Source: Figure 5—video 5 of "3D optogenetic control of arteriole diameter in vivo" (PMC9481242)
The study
The authors express the red-shifted opsin ReaChR in vascular mural cells (smooth muscle cells and pericytes) of mice, stimulate chosen vessels with light through a cranial window, and measure vessel diameter by in vivo two-photon imaging.

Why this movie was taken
It belongs to the controls for direct effects of the stimulation laser. The control mouse expresses only YFP in mural cells (PDGFRβ-Cre x floxed YFP), with no opsin. Grey signal: control vessels are described as labelled with Texas Red-dextran in the blood, so the lumen is bright. Red arrows mark the two stimulated places, each with a pair of spots on opposite sides of the vessel. About 200 mW total, at 1040-1045 nm, is split over the four spots; pulses in this series last 100 ms. A brief darkening of the image marks stimulation, because shutters protect the detectors. The window is about 258 µm wide (stated for the same site). Imaging is usually 3.75 frames/s and videos play at 4x real time; no clock or scale bar is printed.

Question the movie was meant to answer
What, if anything, happens to vessel diameter and the vessel wall after the light pulse in a mouse without opsin, and where?

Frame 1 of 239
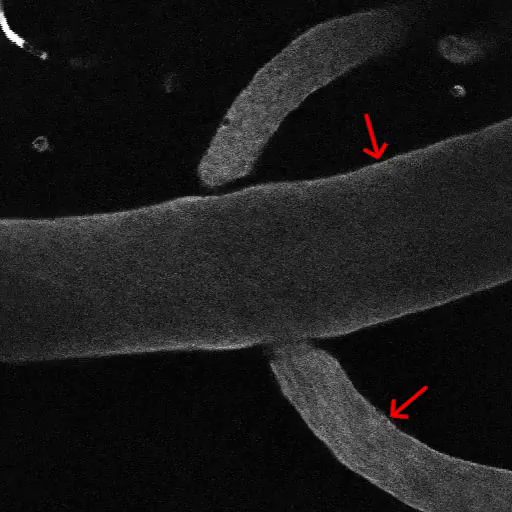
This is a pial vessel network at the surface of the mouse brain. A trunk, about 70 µm across by the stated field width, connects with a branch of roughly 30 µm. A second vessel of similar calibre leaves the focal plane beside the trunk, and small rings nearby are probably capillaries or other microvessels cut across. Texas Red-dextran fills the plasma, so the signal edge marks the inner limit of the wall. Lengthwise streaks in the branch suggest flowing blood, since red cells exclude dye. The trunk's brighter rim could be cell-poor plasma or some mural YFP signal; one frame cannot tell, nor settle artery versus vein.

Mural cells normally set calibre: depolarisation opens voltage-gated calcium channels, and calcium drives actomyosin contraction. ReaChR would trigger this with light, but these cells carry only YFP. Any narrowing after the pulse would therefore have to come from the laser itself, through heating, direct mural-cell excitation or injury, or from spontaneous vasomotion.

For now both arrowed segments look open and smooth-walled, with no local pinch and no dye outside the lumen. The image is not darkened by the shutter, so this appears to be the resting baseline against which diameter and barrier integrity can be judged.

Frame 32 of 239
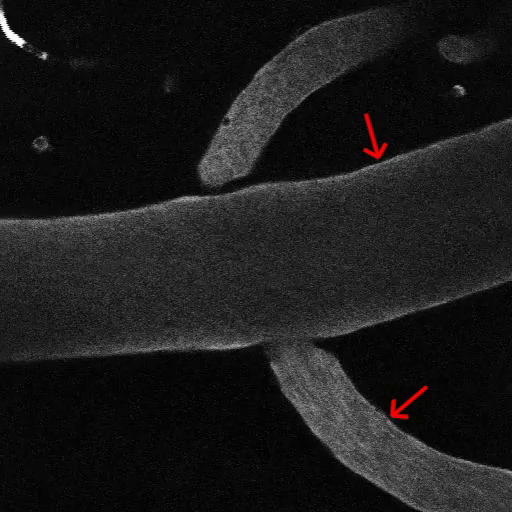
The vessels hold a steady resting tone. Over roughly 4 s (each recorded image is shown twice, so 31 file frames hold about half as many images), the trunk and branch keep their calibre at both arrowed sites to within about 1%, and their junction stays open. Mural-cell contraction is therefore probably balanced against blood pressure. Spontaneous vasomotion runs at about 0.1 Hz in pial arterioles [PMC12096159], so one cycle takes about 10 s and this stretch is too short to exclude it.

The vessels jiggle by about half a micrometre from image to image, with both branch walls moving together, as breathing or heartbeat would move the tissue.

Blood apparently keeps moving through the branch, because its lengthwise streaks rearrange between images. In the neighbouring vessel, a dye-free spot about 3-4 µm across stays at the wall instead of washing away, so it is probably an adherent cell or a small wall indentation. One corner of the branch mouth is dim, probably where the vessel curves out of focus. Both features were there from the start, so neither is a response to stimulation.

Dextran remains inside the lumen, and no image is darkened by the shutter, so this is still baseline.

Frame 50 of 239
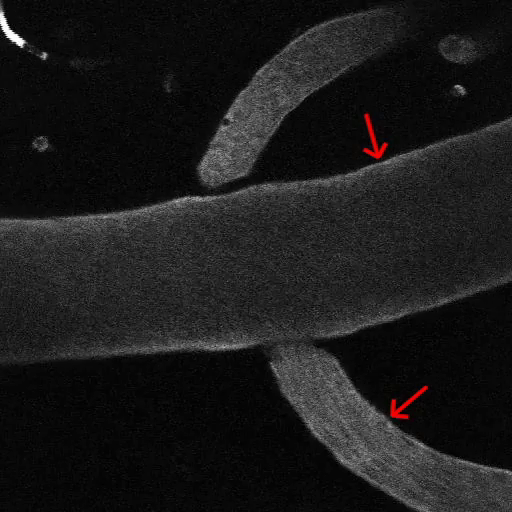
The arterial or venous tone holding these vessels open has not visibly changed over another roughly 2.5 s. The trunk, the branch and their junction keep the same calibre, with no dilation or pinch at either arrowed site. The baseline now spans about 7 s, which is less than one cycle of the 0.1 Hz vasomotion known from other pial arterioles, so a slow oscillation cannot yet be judged. Blood apparently still flows through the branch, where the cell streaks keep rearranging, and the dye-free spot in the neighbouring vessel stays fixed to its wall.

At the arrowed branch wall, a faint bright fleck shows in the latest frames. This edge is slightly uneven in earlier images too, and the blur of the drawn arrow disturbs it, so the fleck is not evidence of dye caught in the wall. Whatever it is, it precedes any light pulse. No leak is visible outside the lumen, and no image so far is darkened by the shutters, so the vessels have not yet been stimulated.

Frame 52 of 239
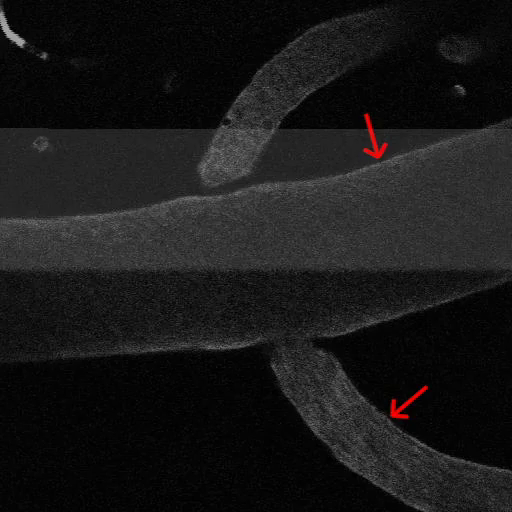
The stimulation light has just reached these vessels, about 7 s into the record, and neither has responded yet. Outside a straight-edged band, the whole image falls to about 63% of its brightness, tissue and lumen alike. That is close to the loss expected if shutters block the detectors for 100 ms of an image lasting about 0.27 s, so this is very probably the pulse. The band itself, raised equally over tissue and lumen across just over a quarter of the frame, is probably stray stimulation light recorded before the shutters closed, not dextran leaking out or YFP brightening.

The trunk and branch walls lie where they did about 0.3 s earlier. That does not yet rule out a direct laser effect, because smooth muscle needs time to raise calcium and shorten, and heating or injury may also show later.

The branch's lengthwise streaks still rearrange, so blood probably keeps flowing. The faint fleck at its arrowed wall is no longer distinct, although the dimming could hide it.

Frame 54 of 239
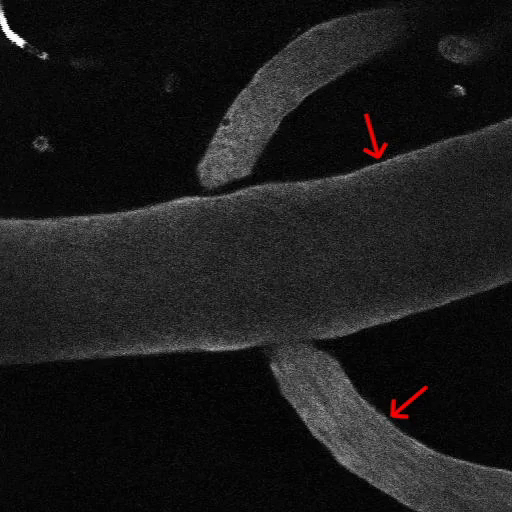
The mural cells show no early contraction after the light pulse. About 0.3 s later, the trunk, the branch and their junction keep their calibre to within about 1%, with no pinch at either arrowed site. Without ReaChR, the light has no opsin current with which to depolarise these cells, so this is the expected result. It is still early, however: in a ReaChR vessel of the same study the narrowing is only about 7% in the first image after the pulse and deepens over the next 2 s, and a slow effect of heating or injury could also come later.

The wall still holds the dextran. The raised background has vanished from tissue and lumen together, far too fast for leaked dye to clear, which supports stray stimulation light. With image brightness restored, the tissue beside both targets is dark and the branch's arrowed wall has no distinct fleck.

Streaks persist in the branch, suggesting that blood still flows, and the neighbouring vessel's dye-free spot remains at its wall.

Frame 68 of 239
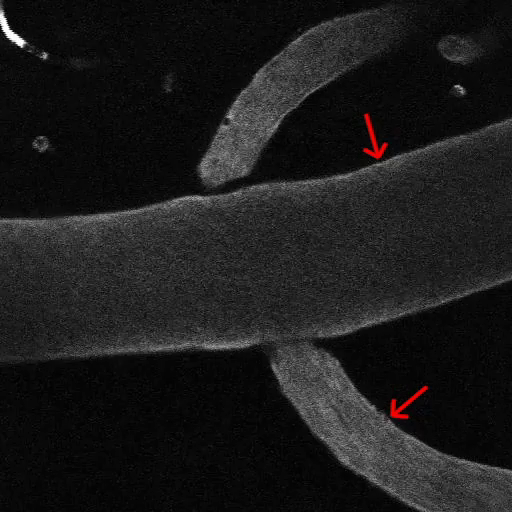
The mural cells still hold the vessels open about 2 s after the pulse. This is the telling moment: a ReaChR vessel of the same study has narrowed by about a quarter by now, close to its maximum, whereas here both arrowed segments stay within about 1% of baseline. Light alone therefore does not strongly excite these cells, though slower heating or injury effects are not excluded. The branch shifts back and forth by less than a micrometre, with both walls moving together, much as it did before the pulse, so this is tissue motion.

At the branch's arrowed wall, the lumen edge looks slightly rough in several frames, with small bright and dark irregularities. Its unevenness is no greater than before the pulse, and similar flecks preceded the light, so it gives no evidence of platelets or other cells sticking to irritated endothelium.

Dextran has not leaked beside either target, and the branch's shifting streaks suggest that blood keeps flowing.

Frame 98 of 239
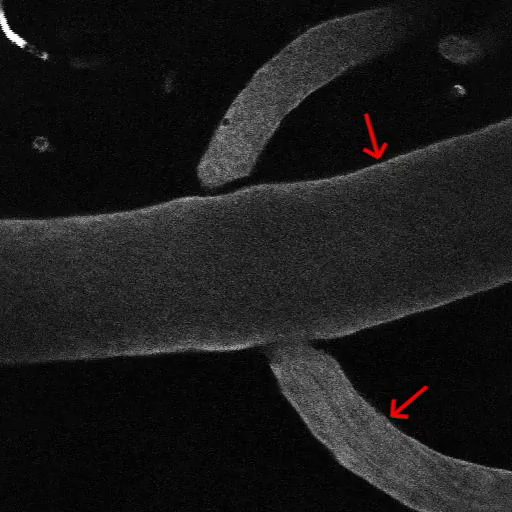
The mural cells keep their resting tone through about 6 s after the pulse. That is long enough for a brisk smooth-muscle contraction to build and, in a ReaChR vessel of the same study, to be already fading, yet neither arrowed segment narrows or widens by more than about 1%. The trunk's wall on the branch side shifts by up to about a micrometre between images while its opposite wall hardly moves, and the whole branch moves with it. The swing reverses repeatedly, which fits tissue on that side moving with breathing or heartbeat better than muscle shortening. In this vessel pair the light pulse without ReaChR therefore does not act as an effective constricting stimulus, though a very small or later change remains possible.

The edge at the branch's arrowed wall grows no rougher, which fits fluctuating plasma and image noise and not a growing attachment of cells. Dextran stays inside both targets, giving no sign of barrier injury, and the branch's rearranging streaks suggest that blood still flows.

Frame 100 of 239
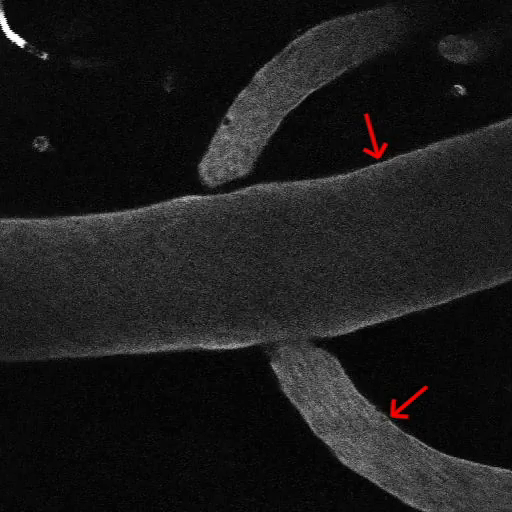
The mural cells still hold the same tone. Over about 0.3 s, both walls of the branch move the same way by 0.7-0.9 µm, and the trunk's branch-side wall moves with them by about a micrometre, while the trunk's far wall and the neighbouring vessel shift much less. Branch calibre stays put. The swing simply undoes the one seen a moment earlier and has recurred since the baseline, nearly alternating between images, so it is probably breathing or heartbeat and not a response to light. The trunk's wall also looks less wavy below the neighbouring vessel's end, which motion during line-by-line scanning, or a slight focus change, could explain without any relaxation of the muscle.

At the branch's arrowed wall, the edge is slightly irregular again just after looking smooth. Because this comes and goes, it still fits noise or passing plasma and cells better than growing platelet attachment.

The branch's broad dark streak gives way to finer ones, so red cells are probably still flowing. Dextran stays within the lumen at both targets, with no visible barrier injury about 6.5 s after the pulse.

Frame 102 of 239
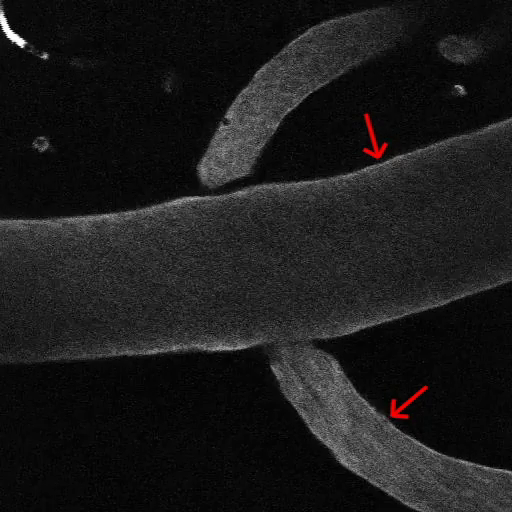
The mural cells still hold both vessels at their resting calibre about 7 s after the pulse, and the visible change is in the blood. In the branch, a dark lengthwise streak now runs from the junction down the middle of the lumen, where 0.3 s earlier the streaks were finer. This is probably a stream rich in dye-excluding red cells carried in laminar flow. The branch walls on either side stay the same distance apart, so the streak does not mark a fold or constriction, and its direction of travel cannot be read.

The branch and the trunk wall on its side swing back by about a micrometre or less, continuing the to-and-fro tissue motion. The neighbouring vessel's dye-free spot now lies right at the lumen edge, as a small shift in focus would produce with an adherent cell or wall indentation.

The branch's arrowed wall gains no growing deposit, and dextran stays inside at both targets.

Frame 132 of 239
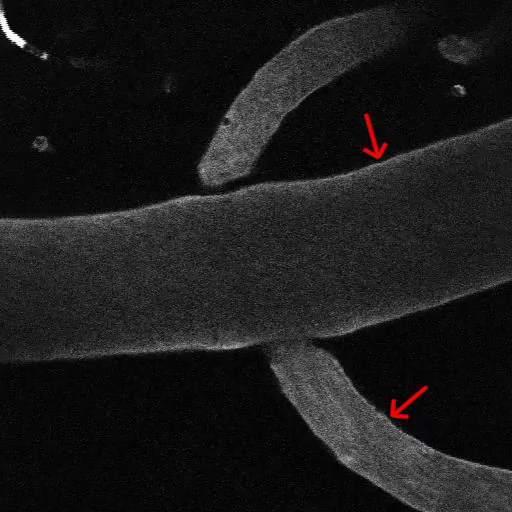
The mural cells still keep both arrowed segments at their resting calibre about 11 s after the pulse, with average changes under 0.1 µm, and the branch's mouth stays open. A delayed constriction from heating or injury therefore becomes less likely on this timescale, though not for later times.

Away from the target, toward one end of the trunk, the wall on the branch side has crept outward by about 0.7 µm on average while the opposite wall stays put, widening the lumen there by about 1%. Slight dilation is possible, but the nearby branch is edging the same way, so tissue drift or a small focus change is at least as likely.

Blood apparently still flows. The branch's dark central streak dissolves into finer lengthwise streaks within about half a second, as passing streams of red cells would.

A small bright fleck sits on the branch wall opposite the arrowed edge in the latest frame only, near where the paired light spot probably fell. Passing plasma or noise is likelier than dye caught in a damaged wall, and no dextran spreads into the tissue. The neighbouring vessel's dye-free spot is again ringed by dye, which fits a small focus shift.

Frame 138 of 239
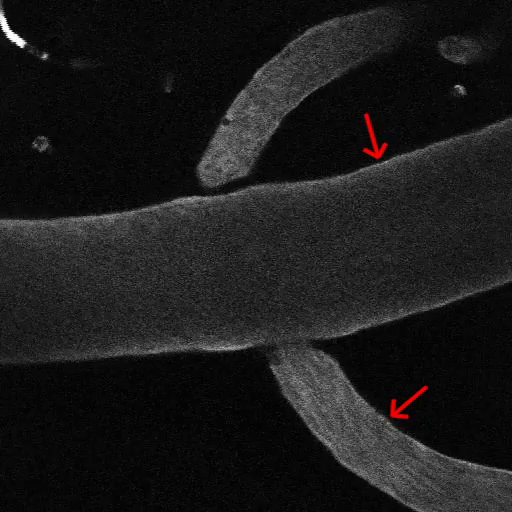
The mural cells still hold both vessels at resting calibre about 11.5 s after the pulse, with no late narrowing or widening at either arrowed segment. The trunk's facing walls move the same way by less than about a micrometre, and its wall near the neighbouring vessel's end again looks less wavy while that vessel's dye-free spot becomes less distinct. These changes together favour a slight tissue or focus shift over muscle relaxation.

The bright fleck on the branch wall opposite the arrow is gone by the next image, about 0.3 s later, and does not return, so it was probably passing plasma or noise and not dye held in an injured wall. The branch's streaks keep regrouping along its length, as flowing red cells would.

The small dim patch at one corner of the branch mouth looks as it did before the pulse, so it belongs to the vessel's shape there, probably where it curves out of focus, and is not a response to light. Dextran stays inside both targets.

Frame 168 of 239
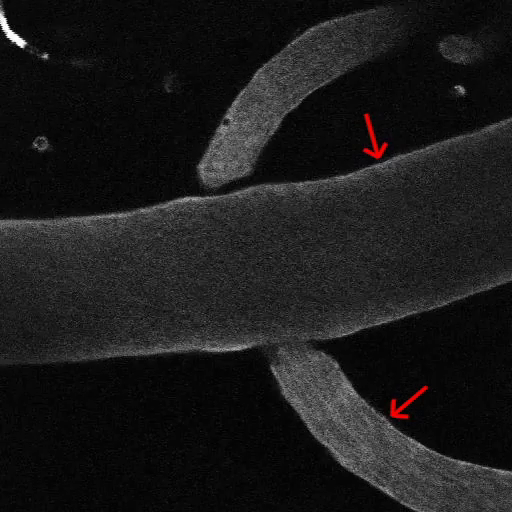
The mural cells keep their tone through about 15.5 s after the pulse. Averaged over these 8 s, both arrowed segments stay within about 0.5% of baseline. Smooth muscle driven by calcium would normally have shortened well before this, so the result further weakens the case for direct laser excitation or a slow heat-induced constriction at this power. Single images scatter by a few tenths of a micrometre, so only smaller changes than that remain hidden.

The branch-side wall toward one end of the trunk now lies about 0.9 µm outside its starting position, with the opposite wall unmoved. This slow, one-sided creep is in the widening direction and away from the arrow, so it is not a constriction; drift of the tissue with the nearby branch could produce it, as could a very slight dilation.

The dim corner of the branch mouth is unchanged, as vessel geometry would be. Streaks in the branch keep regrouping, so blood probably still flows. Dextran has not spread beside either target, and no lasting deposit forms at the branch's arrowed wall.

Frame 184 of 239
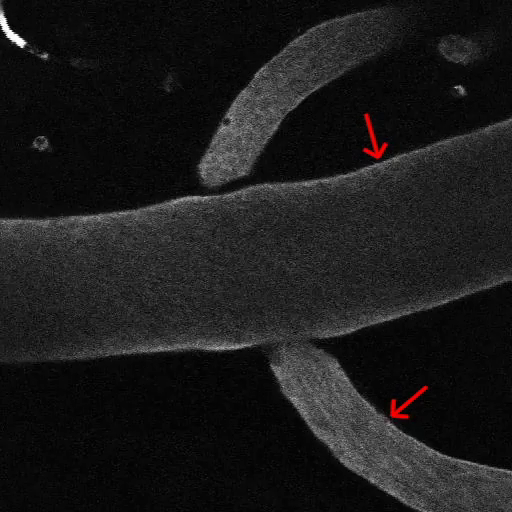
The mural cells still hold both vessels at resting calibre about 17.5 s after the pulse, with no late pinch or widening at either arrowed segment. Toward one end of the trunk, the facing walls again move the same way, the branch-side wall by about a micrometre and the other by about half that, as shifting tissue would move them; muscle shortening would bring them together. Beneath this to-and-fro, the branch-side wall there stays on average about 1 µm outside its starting position.

The branch's arrowed wall is slightly uneven in several of these frames, but the irregularity changes from moment to moment and leaves no growing deposit. Passing cells and plasma, or noise, still explain it better than platelets building up on injured endothelium, although a very small, unstable attachment cannot be excluded.

The dim patch at the corner of the branch mouth is unchanged. Streaks in the branch keep regrouping, so blood probably still flows, and dextran stays inside the wall at both targets.

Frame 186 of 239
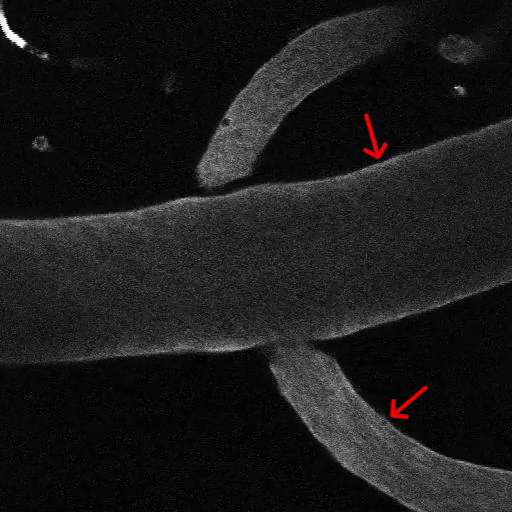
The brain tissue has again shifted slightly, carrying the vessels with it, while the mural cells hold their tone about 18 s after the pulse. Over about 0.3 s, the branch wall draws back from its arrow by roughly 0.5 µm. The facing wall moves the same way by about 0.8 µm, so the lumen is displaced and not pinched. The branch lay in almost this position two images earlier, so this is one more swing of the to-and-fro motion present since baseline, as breathing or heartbeat would produce. Smooth-muscle shortening would bring the walls together and would not reverse this fast. The trunk's branch-side wall moves with the branch, with no local narrowing at its arrow. Small microvessels away from the targets change in sharpness, which fits a slight focus change better than a vascular response.

The corner of the branch mouth is still dim, as vessel geometry would leave it. The branch's streaks regroup, suggesting continuing flow, and dextran stays within the lumen at both targets.

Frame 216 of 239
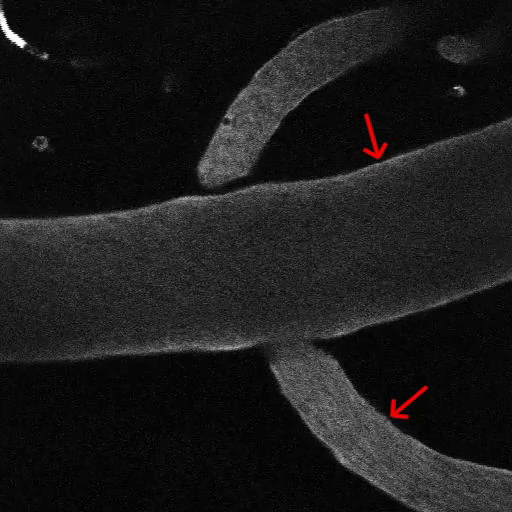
The mural cells still hold both arrowed segments near their resting calibre about 22 s after the pulse, with no delayed pinch. The branch wall that had drawn back from its arrow is close to it again in the next image, 0.3 s later, and then keeps swinging, which supports tissue motion over contraction followed by relaxation. Averaged over this stretch, the branch at its arrow is within 1% of baseline, about 0.2 µm narrower, and the trunk at its arrow about 0.3 µm wider.

Toward one end of the trunk, the slow outward creep of the branch-side wall has reached about 1.4 µm while the opposite wall stays fixed, so the lumen there is about 2% wider. It is not centred on the target and began well after the pulse. Both branch walls have edged the same way, so drift or tilt of the tissue probably explains most of it, though slight dilation cannot be excluded.

Broad dark streaks in the branch come and go and give way to finer ones, suggesting that red cells still flow through an open lumen. The dim corner of the branch mouth is unchanged. Dextran stays inside the wall at both targets, with no lasting deposit.

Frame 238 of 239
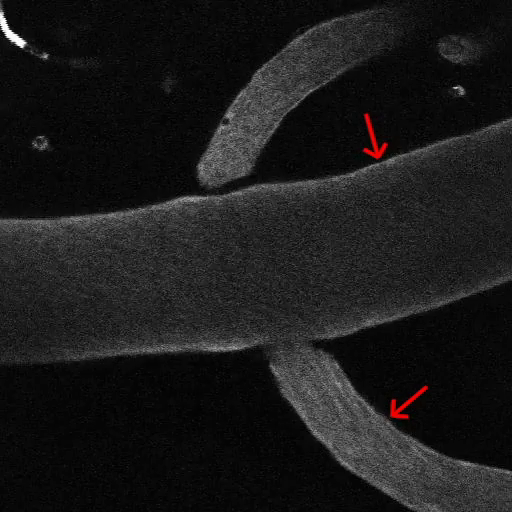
The mural cells keep their resting tone to the end of the record, about 25 s after the pulse. At its arrow the trunk (about 78 µm) ends only 0.3 µm wider than baseline and the branch (about 32 µm) 0.2 µm narrower, both under 1%. The trunk's branch-side wall away from the target stays about 1 µm outward, without growing further. In this vessel pair, light without ReaChR evidently did not drive enough calcium entry or actomyosin shortening to change calibre measurably at the targets. A ReaChR vessel of the same study narrows by about a quarter within 2-3 s at about 200 mW, so that constriction is better explained by the opsin than by heating. Another control vessel at about 265 mW did narrow, so this holds only below that power, and one record cannot exclude very small or later effects.

Blood probably still flows through the branch: its lengthwise streaks regroup, and thin dye-rich lines now run just inside the arrowed wall, probably plasma between streams of red cells. They follow the flow axis and lie within the lumen, unlike dye caught in an injured wall. No dextran spreads outside either target and no deposit builds up, so the endothelial barrier looks intact at this resolution.

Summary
Mural cells set vessel calibre: depolarisation admits calcium, and calcium drives actomyosin shortening. ReaChR would let light start that sequence, but these cells carry only YFP. Each recorded image is shown twice, so the record lasts about 32 s. The trunk (about 71-78 µm) and branch (about 32 µm) held their calibre to within about 1% for the first 7 s, which is too short to judge slow vasomotion. A brief dimming near 7 s, with a band of stray light, marked the pulse. Over the next 25 s neither target constricted or dilated: at the arrows, the trunk ended 0.3 µm wider and the branch 0.2 µm narrower, both under 1%. The vessels swung by about a micrometre or less from image to image before and after the pulse, as breathing or heartbeat would move tissue. Away from its target, one trunk wall crept outward by just over 1 µm. Streaks in the branch kept regrouping, so blood probably kept flowing, and dextran stayed inside. The pulse therefore produced no visible change in tone or barrier at the targets, although artery or vein identity is unresolved.

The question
At both arrowed sites, nothing detectable happens to diameter, and the wall shows no dye leak or lasting deposit. Frames 1-50 give the baseline, frame 52 the pulse, frames 54-98 (to about 6 s) the period when an opsin-driven contraction would be expected, and frames 132-238 (11-25 s) the absence of a late response. For comparison, a ReaChR vessel of the same study narrows by about a quarter within 2-3 s at about 200 mW. A no-opsin vessel at about 265 mW narrows by 13-20%, but not at about 200 mW. The movie thus answers clearly that no such constriction follows here, and argues against heating as its cause in ReaChR vessels, provided power and vessel type match. Changes under about 1% are hidden by motion, wall injury without dye leakage could be missed, and one mouse and one pulse cannot exclude rarer effects.

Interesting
1. Toward one end of the trunk, away from the arrow, the branch-side wall drifts outward by just over 1 µm, beginning several seconds after the pulse, while the opposite wall stays fixed. The lumen there is about 2% wider, and the branch edges the same way. I think tissue drift or tilt is likelier than dilation, with moderate confidence. Repeats without a pulse, and depth stacks, would tell.

2. Some small vessel profiles are bright rings around darker centres, and the trunk has a bright rim. Mural YFP could add to the dextran signal, or cell-poor plasma could line the wall. I am unsure which. Separate YFP and Texas Red channels, or imaging before dye injection, would tell.

3. The branch lumen is nearly twice as bright as the trunk throughout and shows lengthwise streaks that the trunk lacks. It may carry a lower haematocrit, as plasma skimming produces at some branchings, but light absorption by the deeper blood column or a different focal depth could also explain it. Confidence is low. Line scans of red-cell flux and direction, with depth stacks, would test this and help identify artery or vein.

4. The neighbouring vessel keeps a dye-free spot, 3-4 µm across, at its wall for about 32 s. I am fairly confident that it is stationary, but not what it is: an adherent leukocyte or platelet, or a wall indentation. Labelling leukocytes (CD45) and platelets (CD41), with a z-stack, would distinguish these.

